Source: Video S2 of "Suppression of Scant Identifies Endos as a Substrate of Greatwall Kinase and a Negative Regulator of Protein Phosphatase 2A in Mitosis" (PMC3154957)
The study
The authors use Drosophila genetics, RNAi in cultured Drosophila cells and biochemistry to study how the small phosphoprotein Endos (α-endosulfine), the kinase Greatwall, the phosphatase PP2A and the kinase Polo relate to one another in cell division.

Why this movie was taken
It is part of the description of mitosis in living cultured cells treated for three days with double-stranded RNA against endos; Video S1 is the control. The cells are the Drosophila line DMEL, stably expressing GFP-Cid (the Drosophila CENP-A, marking centromeres; green) and β-tubulin-mRFP (microtubules; red). There is one panel, and more than one cell can be in the field. Imaging was by confocal scanner with a 100× objective, 10 z slices about 1 µm apart; whether the movie shows a projection is not stated. Images of Endos-depleted cells were taken every 5 min; the file has 38 frames, so about 185 min if every time point was kept. No clock or scale bar is visible in the two frames checked.

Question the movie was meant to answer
How do centromeres and microtubules behave over time in Endos-depleted cells, compared with control cells?

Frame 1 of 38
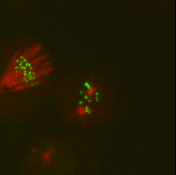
Each of these Drosophila cells is using microtubules to sort its chromosomes, with β-tubulin-mRFP marking the microtubules and GFP-Cid the centromeres on which kinetochores assemble. Normally, Cdk1 phosphorylates many proteins to drive mitotic entry. Greatwall phosphorylates Endos, which then inhibits PP2A carrying its B55 subunit (Tws in flies), so those phosphates persist until anaphase. Losing Endos should leave the phosphatase too active, and the movie tests whether cells can still build a spindle, align centromeres and separate sisters.

The cell at the left edge is already in mitosis, before anaphase. Its many centromeres lie in a broad, uneven band across the middle of the spindle, with no two sets moving apart. Thick microtubule bundles converge toward one pole but end splayed on the opposite side, so that pole is either poorly focused or out of the imaged depth.

The central cell appears earlier, probably in late prophase or early prometaphase: two compact microtubule asters, presumably at centrosomes, sit close together with centromeres scattered between and around them and no clear spindle yet. A collapsed spindle could look similar; later frames should decide. The third cell shows only weak microtubule foci and no clear centromeres, so I cannot stage it.

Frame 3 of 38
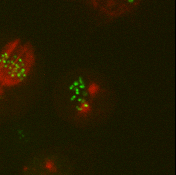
Neither readable mitotic cell has advanced to anaphase over these roughly 10 minutes. In the cell at the left edge, the centromeres have loosened into a wider, less ordered field within the spindle, without separating into two poleward sets. Its microtubule bundles remain dense. The side that was splayed now looks broad and rounded, while the converging pole has slid toward the edge of the field, so pole focusing cannot be judged. Imperfect kinetochore attachments, which keep the spindle checkpoint active, could explain the scatter; so could tilting of the spindle, which has clearly moved.

The central cell keeps its two compact asters at nearly the same spacing, while its centromeres shift together to one side. Several appear as close doublets, probably sister centromeres still held by cohesion. No robust bundles link the asters across the chromosomes, so this still fits late prophase or early prometaphase, and nothing shows a spindle collapsing. Whether the nuclear envelope is open is not visible. Ten minutes is too short to call either cell arrested by Endos loss.

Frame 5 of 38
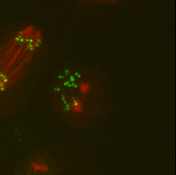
The left-hand cell has entered anaphase: its sister centromeres have separated into two sets near opposite ends of an elongated spindle. The switch was abrupt, with a single field of centromeres about five minutes ago and a wide gap now. The anaphase-promoting complex has presumably activated separase, which cleaves cohesin and lets kinetochore fibres draw sisters poleward. Long microtubule bundles span the gap, and their sliding probably helps lengthen the spindle. No centromeres lag there, though chromosome arms are unlabelled and part of the cell lies outside the field. My earlier suggestion of a checkpoint-holding attachment defect is weakened; spindle tilt could explain the scatter, although anaphase from an imperfect plate remains possible. Endos-dsRNA treatment has not blocked anaphase in this cell, but its knockdown level is unknown.

The central cell still lacks a robust spindle: its asters stay close while centromere doublets spread out on one side, so sister cohesion probably persists. The lower cell's microtubules now form a short bar, which without visible centromeres could be a midbody or a small spindle.

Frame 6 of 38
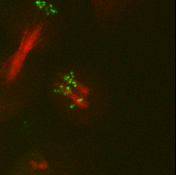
The left-hand cell has gone from anaphase to late anaphase or telophase in about five minutes. Its separate spindle fibres are now one dense central spindle narrowed at its waist, probably squeezed by a contractile ring, though the cortex is unlabelled. The visible daughter centromeres cluster well beyond the bundle's end, so poleward segregation has continued; the other set is not visible. Spindle disassembly and cytokinesis presumably require mitotic phosphates to be removed, which Endos loss should not hinder.

The central cell has begun building its spindle. Both asters now send thick bundles into the centromere field, with fainter fibres beyond it, so the nuclear envelope has probably become permeable and microtubules are capturing kinetochores. This supports late prophase earlier and prometaphase now, rather than a collapsed spindle. Both bundles point the same way, so bipolarity is not established, and scattered centromere doublets remain unaligned.

The lower cell's bar now has a central gap, favouring a midbody.

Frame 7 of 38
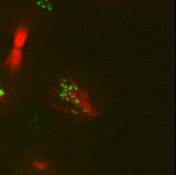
The left-hand cell is carrying out cytokinesis. Its central spindle has shortened and thickened into two dense microtubule blocks meeting at a narrow waist, as antiparallel microtubules are probably bundled at the midzone while a contractile ring squeezes them together. The thin, tubulin-poor gap between the blocks may mark where midzone proteins are concentrating. The second daughter centromere set is now visible as a tight cluster at the field's edge, opposite the first, so both sets have moved well clear of the midzone with no labelled laggards.

The central cell is still in prometaphase. Its microtubules have grown into a fan from two nearby foci on one side, with long fibres passing the centromeres. The foci may be slightly farther apart but do not face each other across the chromosomes, so bipolarity remains unestablished. Centromeres remain largely paired and unaligned, with a few near the foci, as expected while kinetochores are still gaining attachments.

The lower cell's bar has lost its clear gap, leaving the midbody reading unsettled.

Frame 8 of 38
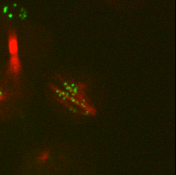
The left-hand cell is continuing cytokinesis. Its central spindle has become a slimmer bundle, still pinched at the waist, as ring ingression probably packs the midzone microtubules closer together. The daughter centromeres farther from the central cell now lie in two loose groups rather than one cluster; they may be spreading as the nucleus reforms, or more of the set may simply have come into view. The other set remains partly outside the field.

The central cell is reorganising its prometaphase spindle. Its two foci have moved farther apart, possibly through motor-driven sliding of microtubules between them, but both remain on the same side of most centromeres. Many centromeres now line up along long bundles running from the lower focus, suggesting microtubule capture and transport along fibres. They are spread lengthwise, with some near that focus, so no metaphase plate has formed. The far bundle ends could be approaching a second pole, but no clear focus shows there.

The lower cell's microtubule bar is smaller, compatible with midbody disassembly or a change in depth.

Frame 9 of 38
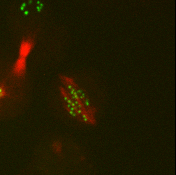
The central cell has made its spindle much more bipolar. Its microtubules now form one elongated array with bundles extending beyond the centromeres at both ends, where previously they fanned mainly from one side. The upper focus has probably moved round to the opposite end, perhaps pushed by motors sliding antiparallel microtubules, though rotation of the spindle could contribute. Both ends remain broad, with separate bundle tips, so pole focusing is incomplete or the poles lie at different depths. Most centromeres now occupy the middle of the array but remain spread along its length, with a pair near the lower end. This is late prometaphase, with congression still under way and no anaphase separation.

The left-hand cell continues cytokinesis: its central spindle narrows to a sharper waist between two flared halves, consistent with further ring ingression. The two centromere groups in its upper daughter keep similar spacing, so they are not progressively spreading.

The lower cell's microtubule bar has faded further, and its stage remains unclear.

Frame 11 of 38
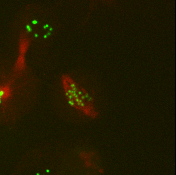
The central cell is gathering its chromosomes toward the spindle equator. Its centromeres now occupy a shorter stretch of the spindle, and the pair that lay near the lower end has joined the rest. Kinetochore fibres and chromosome-associated motors probably drive this congression. Microtubule bundles have drawn together into tapered ends, especially the lower one, so pole focusing has improved, though spindle rotation could sharpen the view. The centromeres still form a broad field rather than a tight plate, with no anaphase separation about 25 minutes after robust bundles appeared.

The left-hand cell is thinning its central spindle, whose tubulin signal falls sharply as midzone microtubules probably disassemble, although focus may contribute. The upper daughter's centromeres have moved back toward the bridge and now outline a ring. The earlier two groups are therefore best read as parts of one reforming nucleus, with centromeres probably near its rim. Microtubules beside the other daughter's centromeres have become more extensive, perhaps an interphase array regrowing from its centrosome.

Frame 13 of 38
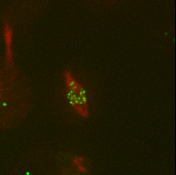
The central cell is still aligning its chromosomes. Most centromeres now sit in a shorter, though still uneven, band around the spindle equator, while two or three remain toward the upper pole. Kinetochores on those stragglers may lack stable attachment to both poles, which would keep the checkpoint active and anaphase off. Both poles are now tapered, and the spindle has turned within the cell, probably pulled by astral microtubules at the cortex or carried by cell movement. About 35 minutes after robust bundles appeared, no sister sets have separated; this alone does not show a delay without the control.

The left-hand cell's daughters remain joined by a longer, thinner bridge whose sharp waist has smoothed out, so they are probably pulling apart before abscission. The lower daughter now shows fine microtubules spread through its cytoplasm, supporting regrowth of an interphase array; its dense microtubule focus has left view.

The lower cell's microtubules form two blocks joined at a waist, again favouring a late cytokinetic bridge.

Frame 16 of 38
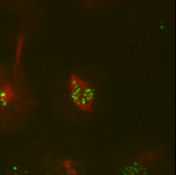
The central cell is still in prometaphase, and its alignment remains incomplete about 50 minutes after robust bundles appeared. Its centromeres now outline a ring or hollow field: some lie along one flank toward the upper pole, others on the opposite flank. Because these groups lie across the spindle axis, this is not anaphase. The spindle looks about a quarter shorter than 15 minutes ago, but the centromeres are spread over nearly the same distance along it, so they have not clearly lost alignment. Tilt of a ring-like plate on a foreshortened spindle would explain the picture; real shortening through poor bipolar tension remains possible. Sister pairing is no longer clear, so cohesion cannot be judged. In S2 cells, the steady spindle before anaphase averages about 35 minutes (PMC3080273), so a delay is becoming plausible, though the knockdown is not yet shown to be its cause.

The left-hand cell's lower daughter has a radial array spreading from a microtubule focus beside its reforming nucleus, probably centrosomal regrowth. Its thinner bridge persists, so abscission is not evident.

The lower cell keeps its two microtubule blocks. Another cell at the lower edge has come into view with many scattered centromeres and weak microtubules, possibly early mitosis.

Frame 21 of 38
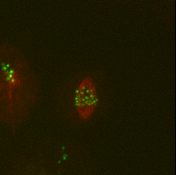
The central cell remains before anaphase, but its spindle now looks more orderly. Its array has become a spindle-shaped bundle tapering at both ends, and the centromeres that lay toward the upper pole have drawn into a broad equatorial field. This field ends fairly sharply on the lower side but stays loose on the upper side, so congression is incomplete. About 75 minutes after robust bundles appeared, no sister sets have separated, which is about twice the average pre-anaphase period reported in S2 cells (PMC3080273). Persistent checkpoint signalling from a few poorly attached kinetochores could explain this wait, but no checkpoint protein is marked.

The left-hand cell's two daughters have probably cut their tubulin bridge. The bridge was last visible 15 minutes ago. Five minutes later the sister came fully into view as a round cell with its centromeres clustered in a reformed nucleus, and no microtubule bundle joined it to the lower daughter. Loss of bridge microtubules is expected around abscission, although the membrane itself is unlabelled. The sister has since left view again. The lower daughter keeps its centromeres in a few bright spots beside a microtubule focus, consistent with a return to interphase.

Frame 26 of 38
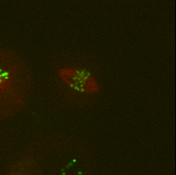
The central cell is still held before anaphase about 100 minutes after robust bundles appeared, but its spindle is turning as a unit. After keeping its orientation for about 10 minutes, it swung by roughly 60 degrees over the next 15. The centromere band turned with it and still lies across the spindle between two tapered ends, so most kinetochores are probably attached to spindle fibres. Cortical dynein pulling on astral microtubules could drive the rotation, though the whole rounded cell may be rolling; neither asters nor cortex are clear enough to decide. The stragglers have largely joined the band, making this near-metaphase, but it remains several centromeres deep. A few weak attachments could sustain checkpoint signalling, or anaphase may be delayed downstream.

The left-hand cell's daughter keeps a few bright centromere clusters and a diffuse microtubule network, supporting interphase. The neighbour now at the lower edge has a few scattered bright centromeres and no spindle, as expected in interphase. It is a different cell from the one I suspected of early mitosis, which left view before it could be staged.

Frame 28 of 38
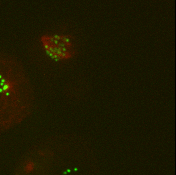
The central cell remains before anaphase about 110 minutes after robust bundles appeared, and the cell itself is now moving and changing shape. Its spindle first turned by about another 30 degrees with the centromeres still in a recognisable equatorial band. Across these 10 minutes it also moved by almost its own length relative to the neighbours. Until 10 minutes ago, faint cytoplasmic tubulin surrounded the spindle as a round cell. Then a lobe extended from one side, and now a small, faint, round body lies where the cell had been. The cell has perhaps blebbed and left cytoplasm behind, or uncovered a fragment beneath it; cell damage during long imaging is another possibility.

The spindle's image has become shorter and broader over the last five minutes, with centromeres across most of it, one tapered pole and a frayed opposite side. Because the centromeres do not form two poleward sets, this is not anaphase. In a cell that is rolling, an oblique view of a ring-like plate is the simplest explanation. Unstable attachments or loss of pole focus could look similar, so this single view does not show that alignment has failed.

The left-hand cell's daughter keeps its centromere clusters beside a microtubule focus, consistent with interphase.

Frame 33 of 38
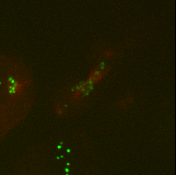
The central cell's spindle is elongating while most of its chromosomes stay behind. Twenty minutes ago it was tapered at both ends around a near-metaphase band. Since then its poles have moved apart steadily, by roughly 80 percent, while the spindle thinned. One or two centromeres reached the region near one pole and a few trail toward the other, but most string out along the middle instead of forming two poleward sets. The polar tubulin foci now stand apart from the central microtubule bundle, so poles and spindle body are probably losing their connection. In the control, sisters are already near the poles when the spindle has lengthened by about a quarter.

About 135 minutes after robust bundles appeared, this also contrasts with the left-hand cell's abrupt, clean anaphase. Scattered chromosomes on elongated spindles are known after endos or Greatwall RNAi in cultured Drosophila cells. In Greatwall-depleted cells the chromatids were still conjoined (PMC3382961). Motor-driven pole separation may therefore be running ahead of sister separation. Partial loss of cohesion after a long wait, described in human cells (PMC3149067), or a disordered anaphase could look alike, because sister pairs are unresolved here.

The left-hand cell's daughter remains in interphase. Another cell with many small centromeres crossed the lower edge five minutes ago, too briefly to stage.

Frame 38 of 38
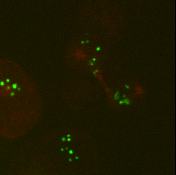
The central cell has moved from a stretched spindle to a slow, disordered, anaphase-like separation. Its centromeres first strung out along the microtubule bundle, then largely cleared the middle over about 15 minutes, whereas the left-hand cell's separated within about five. They now form a compact clump toward one pole and a loose trail toward the other. The two sides differ in arrangement more than in amount: the trailing side held about 30 percent of the GFP-Cid signal 20 minutes ago and about 45 percent now, so unequal segregation is not established, and some centromeres may lie out of the imaged depth.

The central bundle narrowed to a waist and then faded, resembling the left-hand cell's central spindle, while faint cytoplasmic tubulin gathers around both ends; together these favour mitotic exit. Cohesion fatigue in a still-arrested cell remains possible, because neither cyclin B nor the cortex is marked and no ring of centromeres shows a reforming nucleus. The poles moved slightly farther apart for five minutes, then came back by about a sixth as the spindle bent, so elongation has stopped. The polar foci sit off the bundle's axis. Foci apart from the central spindle also occur in control telophase, but there the centromeres cluster beside them. Excess PP2A-B55 activity could plausibly cause these faults; one slow cell beside a cleanly dividing neighbour cannot prove it. The neighbouring cells still look interphase.

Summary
Dividing cells need high Cdk1-driven phosphorylation to build a spindle and align chromosomes, then timely dephosphorylation to exit mitosis. Endos, activated by Greatwall, normally restrains PP2A-B55 during the first phase. In this Endos-dsRNA culture, two cells behaved very differently. The left-hand cell had an uneven plate at 0-10 min, separated its centromeres by 20 min, carried out cytokinesis from about 25 min, had lost its visible bridge by 90 min and looked interphase-like by about 100 min. The central cell built robust microtubule bundles at 25 min and a bipolar spindle by 40 min. It then stayed before anaphase for about two hours; in S2 cells the steady pre-anaphase spindle averages about 35 min (PMC3080273). Its centromeres stayed in a broad band that tightened most at about 120 min. The spindle turned by about 90 degrees and the cell lost its round outline around 110-135 min. The poles then moved apart, doubling their distance between 140 and 165 min, while most centromeres lagged in the middle. They separated slowly and in disorder by 185 min. Unstable attachments that keep the checkpoint active probably explain the wait, but no checkpoint or cyclin B marker shows this.

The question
The movie answers the question partly. After Endos dsRNA, one cell kept its centromeres loosely aligned on a bipolar spindle (frames 9-30), elongated that spindle around them (frames 30-34), then separated them slowly into a clump and a loose trail (frames 34-38). The control cell built its spindle from the same two-aster start, but its centromeres formed a tight plate, with an axial spread about 0.05-0.06 of spindle length against mostly 0.10-0.12 here. Its sisters then parted together and had reached the pole regions by the time the spindle had lengthened by a quarter. The control's frame interval is not known, so durations cannot be compared directly. Spindle assembly and bipolarity were therefore possible without full Endos function, whereas tight alignment and the coupling of sister separation to spindle elongation looked faulty. This matches the delayed anaphase and scattered chromosomes on elongated spindles reported for endos RNAi, which B55/Twins co-depletion suppressed (PMC3382961). The left-hand cell, however, entered anaphase abruptly with no visible laggards (frames 4-7). Knockdown in each cell is unknown, so two treated cells and one control cannot show how often Endos loss causes these faults.

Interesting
1. The spindle elongates before most centromeres separate (frames 30-34), the reverse of the control's order. Either pole-separating motors act before cohesin is cleaved, or attachments are too weak to carry sisters poleward. Confidence in the order is good; confidence in either cause is low. Follow cyclin B-GFP and a cohesin marker, and test whether removing the checkpoint protein Mad2 shortens the wait or co-depleting Tws restores the order.

2. The polar microtubule foci stand apart from the spindle body while centromeres are still in the middle (frames 33-34). Endos loss might weaken the anchoring of centrosomes to spindle fibres, or a long mitosis might do so. Confidence is moderate, because the foci are not proven centrosomes and control foci also part from the central spindle in telophase. Image a centriole marker, and compare with control cells held in metaphase for equally long.

3. The spindle swings about 90 degrees with its centromere band (frames 23-27), and by frame 28 the cell has shifted, leaving a faint round body in its former place. Astral pulling, rolling or blebbing of the whole cell, or damage from long imaging, to which S2 cells are sensitive (PMC3080273), could explain this; confidence in the cause is low. Label the cortex, lower the light dose, and deplete the cortical dynein anchor Mud.

